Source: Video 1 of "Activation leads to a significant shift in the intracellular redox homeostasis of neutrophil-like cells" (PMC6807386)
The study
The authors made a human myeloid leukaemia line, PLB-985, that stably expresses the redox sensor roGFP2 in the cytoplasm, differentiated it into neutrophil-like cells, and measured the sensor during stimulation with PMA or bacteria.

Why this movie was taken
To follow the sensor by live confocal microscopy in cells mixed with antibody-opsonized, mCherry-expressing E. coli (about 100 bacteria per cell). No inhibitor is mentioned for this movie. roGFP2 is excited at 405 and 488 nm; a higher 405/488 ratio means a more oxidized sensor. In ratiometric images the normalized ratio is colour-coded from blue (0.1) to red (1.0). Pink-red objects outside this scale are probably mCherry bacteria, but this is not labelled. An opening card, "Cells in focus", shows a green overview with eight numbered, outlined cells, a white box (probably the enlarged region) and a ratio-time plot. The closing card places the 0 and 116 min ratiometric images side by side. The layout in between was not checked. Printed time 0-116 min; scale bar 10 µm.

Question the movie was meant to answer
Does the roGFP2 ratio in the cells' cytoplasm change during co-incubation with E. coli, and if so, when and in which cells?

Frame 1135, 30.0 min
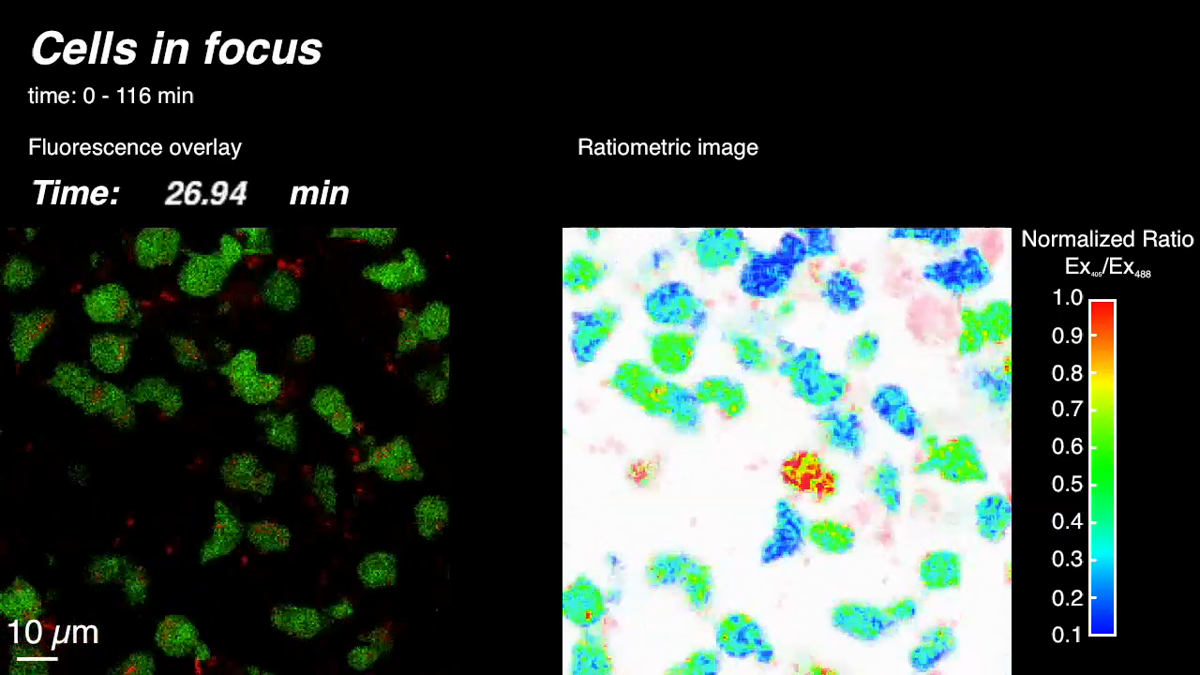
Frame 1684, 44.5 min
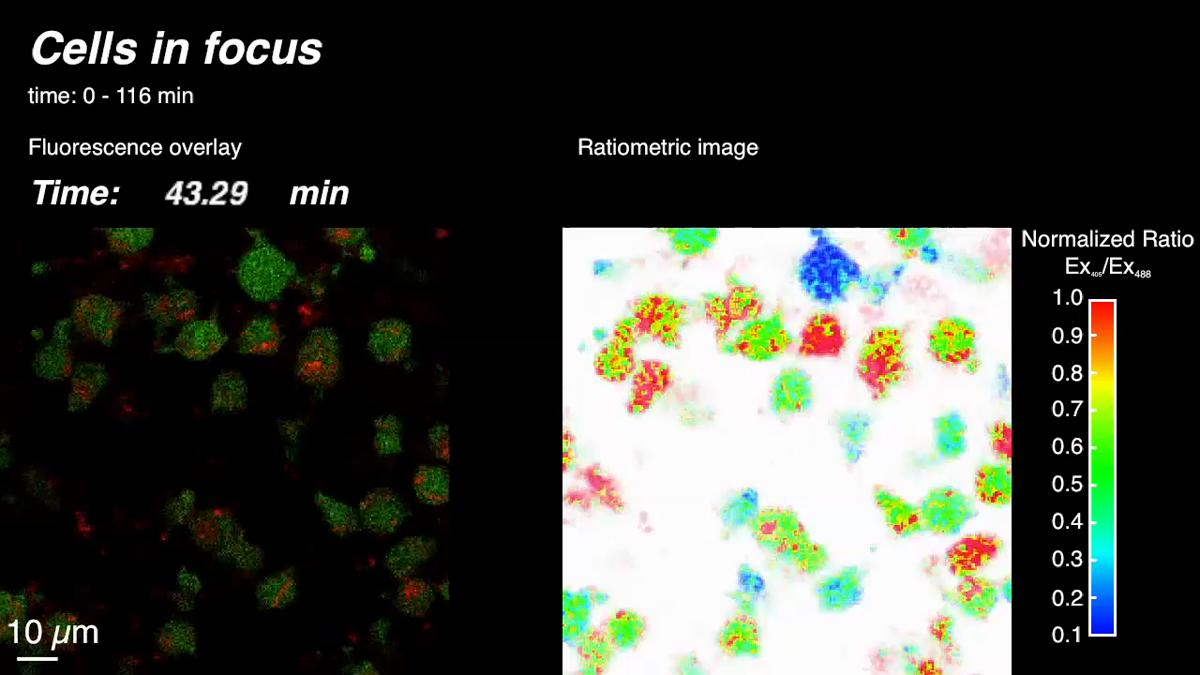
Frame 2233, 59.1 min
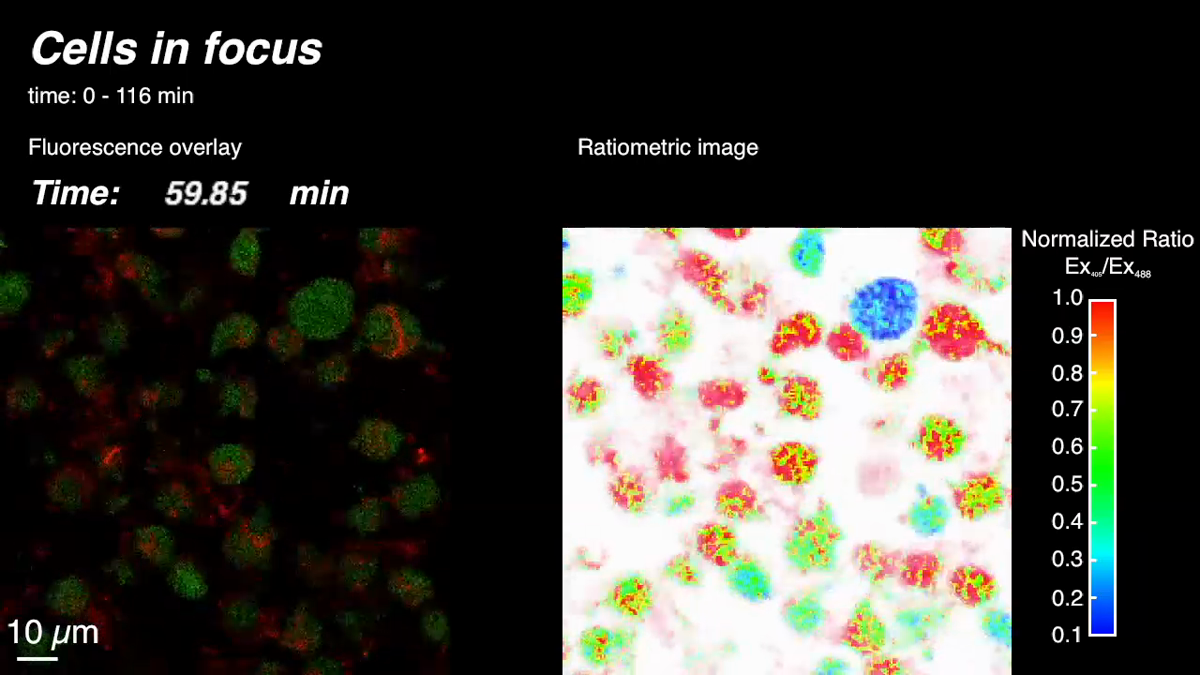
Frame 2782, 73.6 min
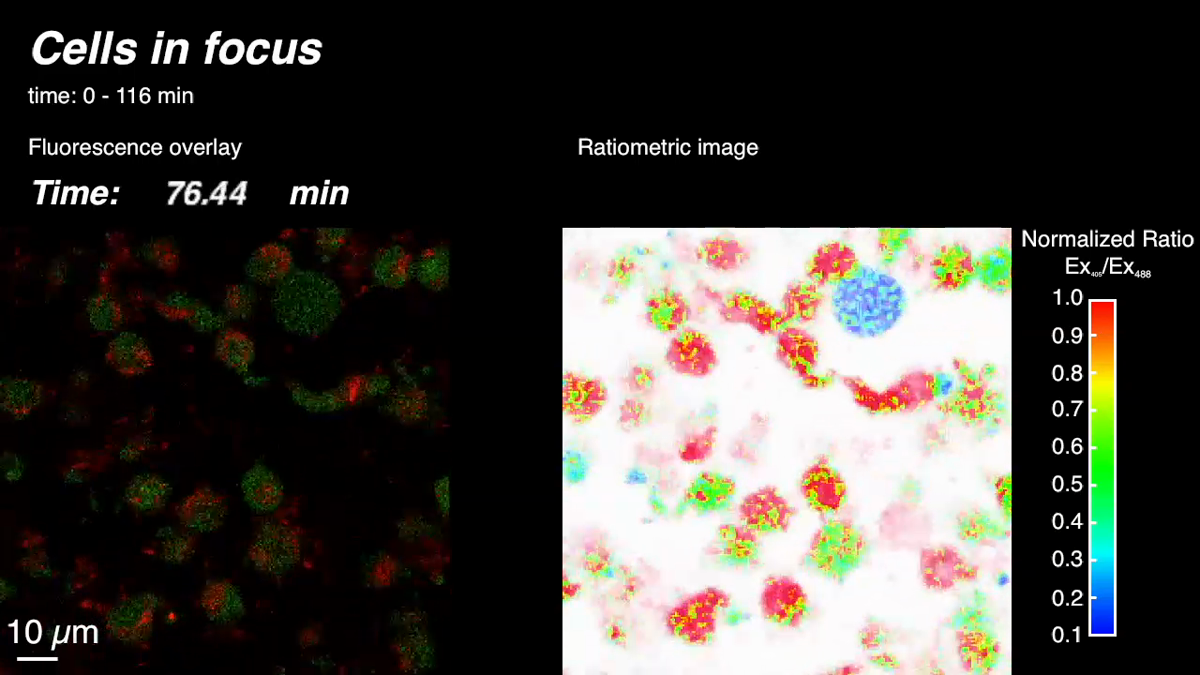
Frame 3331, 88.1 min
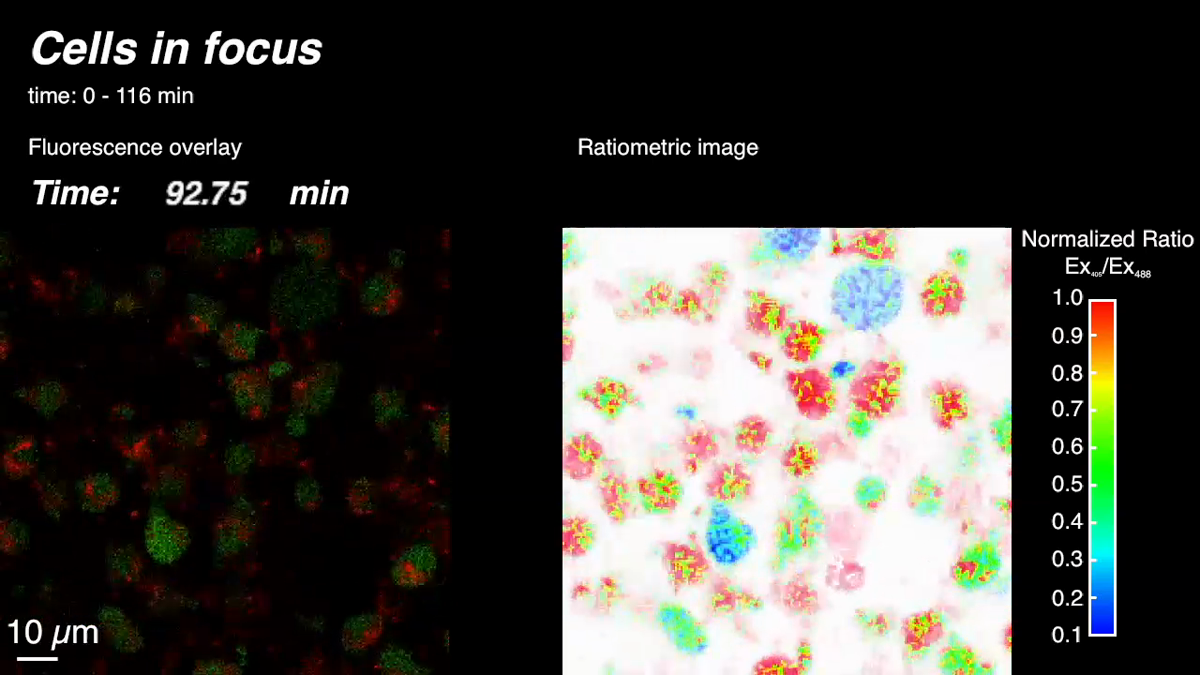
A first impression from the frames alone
One large cell keeps its cytoplasm reduced for over an hour while touching strongly oxidized neighbours. Seen: the cell stays near 0.1-0.25 from about 12 to 110 min (printed clock). Neighbours at 0.8-1.0 touch it, and almost no bacterial signal lies over it. It is also among the cells in focus longest. This argues against shared extracellular H2O2, light-induced oxidation or bleaching as sufficient causes of the general rise. Inference: oxidation needs a trigger inside each cell (uptake, NOX2 assembly), or this cell has unusually strong reducing capacity. Established: PLB-985 cultures can contain poorly differentiated cells with little NOX2 or phagocytosis. Untested alternative: oxidants do reach the cell, but its catalase, peroxiredoxins and glutathione clear them, so it is a sink rather than a bystander.

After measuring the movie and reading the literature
One oversized, bacteria-free cell never oxidizes, then vanishes
In one recording, one unusually large cell showed almost no bacteria in the imaged plane and kept its redox sensor near the resting value for over an hour while most cells around it became oxidized; it slowly rounded and faded and then disappeared from the image within about half a minute, and why it did any of this was not tested.

The tests that would settle the cause are missing: no oxidant or DTT challenge, no z-stack, no differentiation marker, no second recording. Everything below concerns 1 cell in 1 recording.

Neutrophil-like PLB-985 cells carrying cytoplasmic roGFP2 were filmed with opsonized mCherry E. coli. The central observation holds. In 154 of 154 tracked frames from 36 to 109 min the large cell's median ratio is 0.16-0.25. In 12 of 12 later time points examined it is below 0.3, among 29-46 objects with medians of 0.67-0.91. Ten other low objects appear at those points, eight of them small; they were not tracked, so I do not claim that it is the only lasting non-responder. It is about 15-17 µm wide against about 10 µm. Almost no bacterial red lies over it (0-2.3% of pixels against 26-51% elsewhere), though a few red pixels occur before 60 min. Before 36 min its identity is probable only.

One part of the observation is overstated: contact with oxidized neighbours is intermittent, positive in 10 of 154 frames by a strict measure.

The first reader missed its fate. It rounds after about 45-50 min, loses about 90% of its green, and at printed 109.6-110.3 min fades to nothing in place while neighbours and far field are unchanged. One measure shows it widening to about 19 µm; another does not. Lysis and leaving the single focal plane are about equally likely.

Why it stayed reduced is inferred. Best supported is that it ingested no bacteria and started no NOX2 burst of its own: the paper finds that oxidation needs NOX2 and PI3K and calls phagocytosis rate-limiting. An unresponsive sensor or strong oxidant clearance is not excluded. The cell does argue that scanning light and bleaching alone need not raise the ratio: it lost three quarters of its green by 87 min and still read about 0.22. It says little about extracellular H2O2, because unfused roGFP2 follows glutathione.

Novelty is low. The text says that cells without E. coli are reduced. Fig. 3B displays this cell without comment and Fig. 4 plots eight other cells, all rising. The nearest other paper opened, PMC5839695, found non-ingested bacteria less oxidized than ingested ones in the same co-culture. What is left as new is one measured non-responder and its unexplained disappearance.

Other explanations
1. Unresponsive sensor or failing cell, about 12%. For: rounding, fading, sudden loss, no challenge given. Against: it was still protrusive until about 45 min when already far below the others.
2. Oxidant sink with strong reducing capacity, about 10%. For: large size, intermittent contact, small slow rise. Against: it lacks visible bacteria, so extra capacity is not needed. Not excluded.
3. Bacteria above or below the plane, or very few inside, about 5%. For: a few red pixels before 60 min. Against: low mean red throughout the tracked series while shape and position changed. A single plane cannot exclude it.
4. Ratio artefact, about 3% for 36-70 min, higher after 90 min. For: late dimness, colour coding, compression. Against: brighter than the others in the early period, uniform hue.
5. Disappearance: detachment or moving out of focus, about 45%. For: single plane, cells not known to be firmly attached, no visible debris or released green. Lysis, about 50%. For: fades in place in about 0.5 min with neighbours still, after a widening that one of two measures shows. Widening may also be flattening or settling.
6. Fading: bleaching of the reduced sensor, dilution, acidification or leak; not separable. Oxidized cells are an imperfect bleaching control because they absorb less at 488 nm (established knowledge).

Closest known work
PMC6807386 (source, opened): same cell visible in Fig. 3B and the same rule, reduced without uptake. Left as new: a measured time course of one lasting non-responder and its disappearance.
PMC5839695 (opened, keyword passages only), nearest other paper: in PLB-985 co-culture, non-phagocytized E. coli were significantly less oxidized than ingested ones, and roGFP2 oxidation was largely diminished with PLB-985 lacking NOX2 activity. Same principle, oxidation tied to ingestion; there the sensor is in the bacterium, here in a host cell.
PMC2322942 and PMC5347011 (search hits in a check, not opened): PLB-985 differentiation and p47phox-deficient model; leads only.
Five searches gave no closer single-cell report in their top hits; this is not a proof of absence.

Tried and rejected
Strict contact measure: came out against 'touching for over an hour' (6.5% of 154 frames). Mask area: came out against widening; only the half-maximum radius shows it. Early fading: no faster than other reduced cells. Red pixels: not zero before 60 min, so my earlier wording 'no red in any section' is withdrawn. Other reduced objects: 10 at 12 time points, not tracked, so 'the only one' is withdrawn. Raw mean red (22 against 21 early) was mostly bleed-through of about 0.235 x green. Tracking loss after 109 min was real disappearance. Global focus or stage jump at that moment: rejected. Folders other4 and other5 could not be viewed.

